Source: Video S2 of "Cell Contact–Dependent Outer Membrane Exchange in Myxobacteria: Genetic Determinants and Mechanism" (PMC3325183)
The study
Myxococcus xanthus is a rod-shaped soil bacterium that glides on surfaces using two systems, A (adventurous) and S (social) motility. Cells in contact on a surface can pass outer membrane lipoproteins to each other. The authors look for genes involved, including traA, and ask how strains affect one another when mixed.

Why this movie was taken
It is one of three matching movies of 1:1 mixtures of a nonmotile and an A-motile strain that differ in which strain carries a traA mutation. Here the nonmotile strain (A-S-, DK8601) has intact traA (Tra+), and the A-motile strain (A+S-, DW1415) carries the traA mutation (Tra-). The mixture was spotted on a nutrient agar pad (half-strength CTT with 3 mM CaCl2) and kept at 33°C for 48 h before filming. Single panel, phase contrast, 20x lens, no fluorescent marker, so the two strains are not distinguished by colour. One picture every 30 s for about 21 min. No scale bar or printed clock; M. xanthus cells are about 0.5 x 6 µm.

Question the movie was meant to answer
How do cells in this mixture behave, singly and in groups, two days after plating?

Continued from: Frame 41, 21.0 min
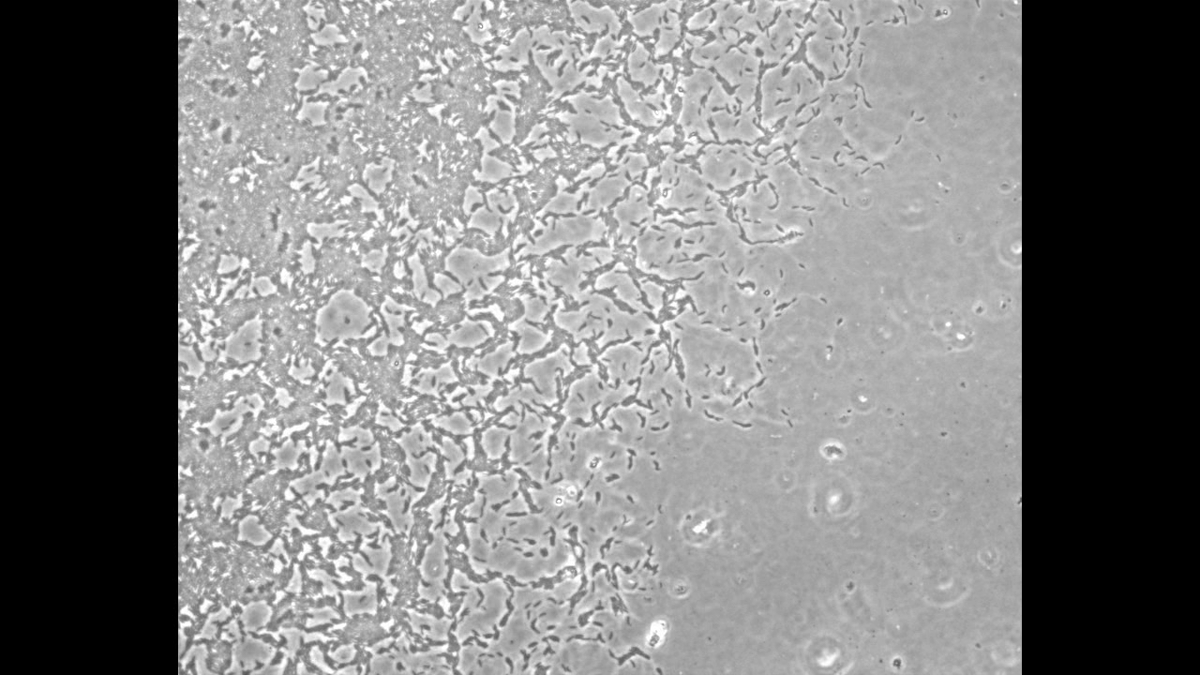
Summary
*Myxococcus xanthus* A-motile cells glide with envelope motors that push against surface adhesions, and need no pili. Here Tra- A-motile cells share a colony edge with Tra+ nonmotile cells; because outer membrane exchange needs TraA in both partners, it should be blocked.

At 0.0 min the colony grades from a gapped sheet into a mesh of strands and scattered outlying rods. By 2.6 min a long strand breaks, and by 5.2 min it has rejoined, too fast for growth. At 7.3-10.0 min closely aligned cells keep shifting inside dense bands whose area hardly changes, and a lone rod beyond the front comes apart into two that separate. By 15.2 min one of them has travelled back to the colony. From 12.6 to 20.5 min strands form, split and rejoin and small gaps merge or fill, while rods inside the largest gap stay fixed. The last half minute brings only local shifts.

Motile cells, probably the Tra- strain, thus remodel the population. The average front position changes by no more than a few micrometres.

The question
Two days after plating, many cells move singly and in transient groups: they align, join strands and leave them within minutes. Others, including the rods in the largest gap, hardly move for 21 min and are probably nonmotile Tra+ cells.

The matching movies give the contrast. Over about 5 min, only about 58% of the area covered by cells here stays covered. The reverse mixture, with the mutation in the nonmotile strain, is similar (about 52%), but where both strains are Tra+ about 86% stays covered and most rods are still. That field is sparser, so the numbers compare only roughly, but the difference is large. Active gliding therefore goes with loss of TraA from either partner, as expected if two-way exchange lets nonmotile cells restrain motile ones. Other work likewise finds that nonmotile cells block swarming of motile cells only when their TraA types match (PMC3820747). Strain identity here is still inferred from behaviour, and each mixture is one movie.

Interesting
1. Outlying rods move alone, and not only outward. Between 0.0 and 21.0 min the outer member of an isolated pair moves roughly 9 µm from its partner without lengthening, so this is travel rather than growth. Two other outlying rods come apart at 1.1-1.6 and 8.4-10.0 min, and in each case the inner partner moves back toward the colony. Sure of the movement; unsure whether partners were newly divided sisters. Test: label each strain and film at higher magnification.

2. The cells are busy but the edge does not spread. In other work A+S- swarms expand at up to 0.67 µm per minute (PMC2230681), about 14 µm in this time; here the front shows no consistent advance. Reversals, inward travel or still neighbours could explain this. Fairly sure of the lack of advance, unsure of the cause. Test: film for hours and compare with A-motile cells alone.

3. The largest gap and its rods persist while small neighbours merge or fill. The other large gap keeps its place but changes outline, and rods enter and leave it, so motile cells can cross bare agar. Nonmotile cells may hold the largest gap's centre. Moderately sure. Test: map strain identity inside gaps and along their rims.

